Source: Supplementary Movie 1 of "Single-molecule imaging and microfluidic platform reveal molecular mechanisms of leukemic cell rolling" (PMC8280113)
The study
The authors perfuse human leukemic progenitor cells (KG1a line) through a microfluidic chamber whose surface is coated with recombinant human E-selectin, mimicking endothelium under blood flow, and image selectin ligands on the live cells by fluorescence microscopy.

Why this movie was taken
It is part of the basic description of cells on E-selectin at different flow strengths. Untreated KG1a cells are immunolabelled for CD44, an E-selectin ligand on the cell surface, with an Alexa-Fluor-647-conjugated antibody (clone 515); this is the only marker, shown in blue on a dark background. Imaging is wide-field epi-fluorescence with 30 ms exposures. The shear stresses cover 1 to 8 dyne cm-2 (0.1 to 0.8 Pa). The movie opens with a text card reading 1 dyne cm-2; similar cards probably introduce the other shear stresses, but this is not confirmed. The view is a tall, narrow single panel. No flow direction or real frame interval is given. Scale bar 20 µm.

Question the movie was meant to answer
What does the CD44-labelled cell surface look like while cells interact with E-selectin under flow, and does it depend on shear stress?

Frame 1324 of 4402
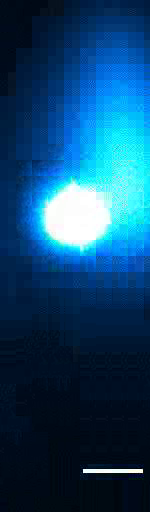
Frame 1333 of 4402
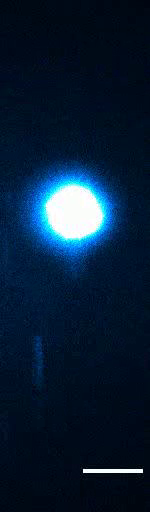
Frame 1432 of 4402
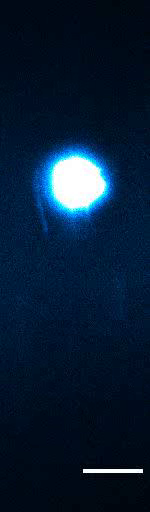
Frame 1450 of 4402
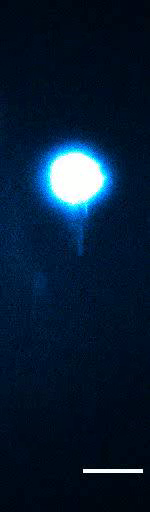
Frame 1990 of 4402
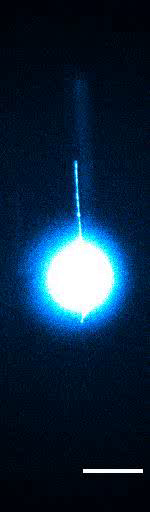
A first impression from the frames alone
Two slings settle one after the other on almost the same flow line, at different heights in the same frame. Seen: the first leading process is a broad blur at 1815 and sharp at 1938. At 1990 it is sharp beside a second, blurred process. By 2061 the second is sharp too, with its tip at nearly the same distance downstream as the blurred end at 1990. A sharp and a blurred process in one frame rule out a simple whole-field focus change. Inference: each process is first held above the floor by flow, then comes down and lies along E-selectin, so the cell lays adhesive membrane ahead of itself in sequence. Both tips lie within a few micrometres sideways of each other, so one landed sling may guide the next, or both may simply follow the same streamline.

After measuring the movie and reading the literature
One sling comes into focus beside another
In one rolling leukaemic cell, a thin membrane thread floating ahead in the flow comes into focus beside a thread that was already sharp, a behaviour the source paper shows in 3D and an earlier neutrophil study explains by flow and cell rotation.

What cannot be tested comes first: the movie has no z-scale and no TIRF, and only every eighth frame was available. Contact with E-selectin, adhesion and landing speed are therefore untested.

A KG1a cell rolling on E-selectin carries thin membrane threads, called slings, ahead of it in the flow. The first reader saw two come into focus in turn at 4 dyne cm-2 and asked whether the first guides the second. This is one cell and two slings.

The sequence of blurred and sharp images is real. The second sling is 13-17 px wide at 1977-2009, beside a first sling of about 3 px, and narrows to about 3 px by 2041, while the cell edge barely changes (15.5 to about 15 px). A focus change of the whole field does not explain that. The first sling is less clear: its sharpening at 1865-1881 came with a sharper cell edge (21 to 13 px) and a smaller saturated disc, so refocusing may have contributed. So a height change is well supported for one of the two slings.

The descent was not simply one-way. A broader component lay beside the first sling at 1897-1953, then blurred strongly, ran downstream, and only later sharpened. If it is the second sling, it rose first. The integrated light also rose on sharpening, which pure defocus should not do; clipping and compression may be responsible.

The shared line needs no guiding. In five of five shear segments the slings point along the cell's path to within a degree. Over 21 sling episodes the sideways offset has an SD of 0.95 µm; slings of different segments fall within 0.7 µm of one another in 34% of 170 pairings and within 1.3 µm in 65%. The pair here is 0.3-1.3 µm apart, an ordinary spacing.

A blurred sling turning sharp was measured twice in one of four other movies opened, Movie 3, without a focus control.

The behaviour is already reported. Supplementary Figure 18 of the source shows, in 3D, one sling held above another, passing beyond its tip and ending low beside it. Marki and colleagues showed by side view that neutrophil slings align with streamlines, hang, and land when rotation brings their root down. That mechanism is inferred here, not seen. Figure 2 and Supplementary Figures 10, 11, 16 and 17 were not viewed. What remains is the guiding idea, which a single pair neither supports nor excludes.

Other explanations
1. Whole-field refocus. Second sling: against, first sling stayed narrow and edge width changed by 1 px or less between 2009 and 2025-2049, though cell diameter fell 9%; about 0.05. First sling: not excluded, edge and diameter changed together with it; about 0.3. Single-sling swings elsewhere (1 dyne 409-665) and the Movie 3 events: not excluded.
2. Sideways flutter during exposure. The bead on the FIRST sling was broad along its axis too (18-24 px, against 8.7 when sharp), in 4 of 5 blurred frames; the fit at 1857 gave the opposite (4.7 axial, 28.7 lateral) and is probably a failed fit. The second sling has no bead and its tip edge is noisy; about 0.1 for the second.
3. First sling guides the second. Not needed: 0.3-1.3 µm is typical of unrelated slings. One pair cannot exclude it; about 0.03.
4. One folded or branched sling. Two peaks and separate tips favour two, but a shared root is possible; about 0.1.
5. Compression. Faint blur is unreliable between frames, but narrowing continues over five sampled frames, 2017-2049.

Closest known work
PMC8280113 (source, opened): Supp. Fig. 18 is the nearest result, same cell line and ligand surface; differs in shear (2 against 4 dyne) and 3D against 2D imaging.
PMC4928115 (Marki 2016, opened): mouse neutrophils on P-selectin at 10 dyne, side view. Slings align with streamlines, hang several hundred ms (1.2 s in Fig. 4A) and reach the wall once cell rotation brings the neck down. Differs in cell, selectin and shear.
Left as new: nothing of substance; only the guiding idea is absent from both as read, and it is untested. The original 2012 sling paper was not returned by search and not opened.

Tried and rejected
Refocus tested by cell edge and first-sling width: rejected for the second sling, not for the first. Guiding tested against slings of different segments: no excess closeness. Tip-first landing: widths fall together along the second sling at 2025-2041, no front resolved at 8-frame sampling. Integrated light of the second sling rose from about 660 to 900-1,150 units; not interpreted because of display clipping and compression, though a pure defocus should conserve it. Conversion to seconds avoided: Supp. Fig. 12 times do not match frame counts at 30 ms. The first measuring script failed and was corrected.

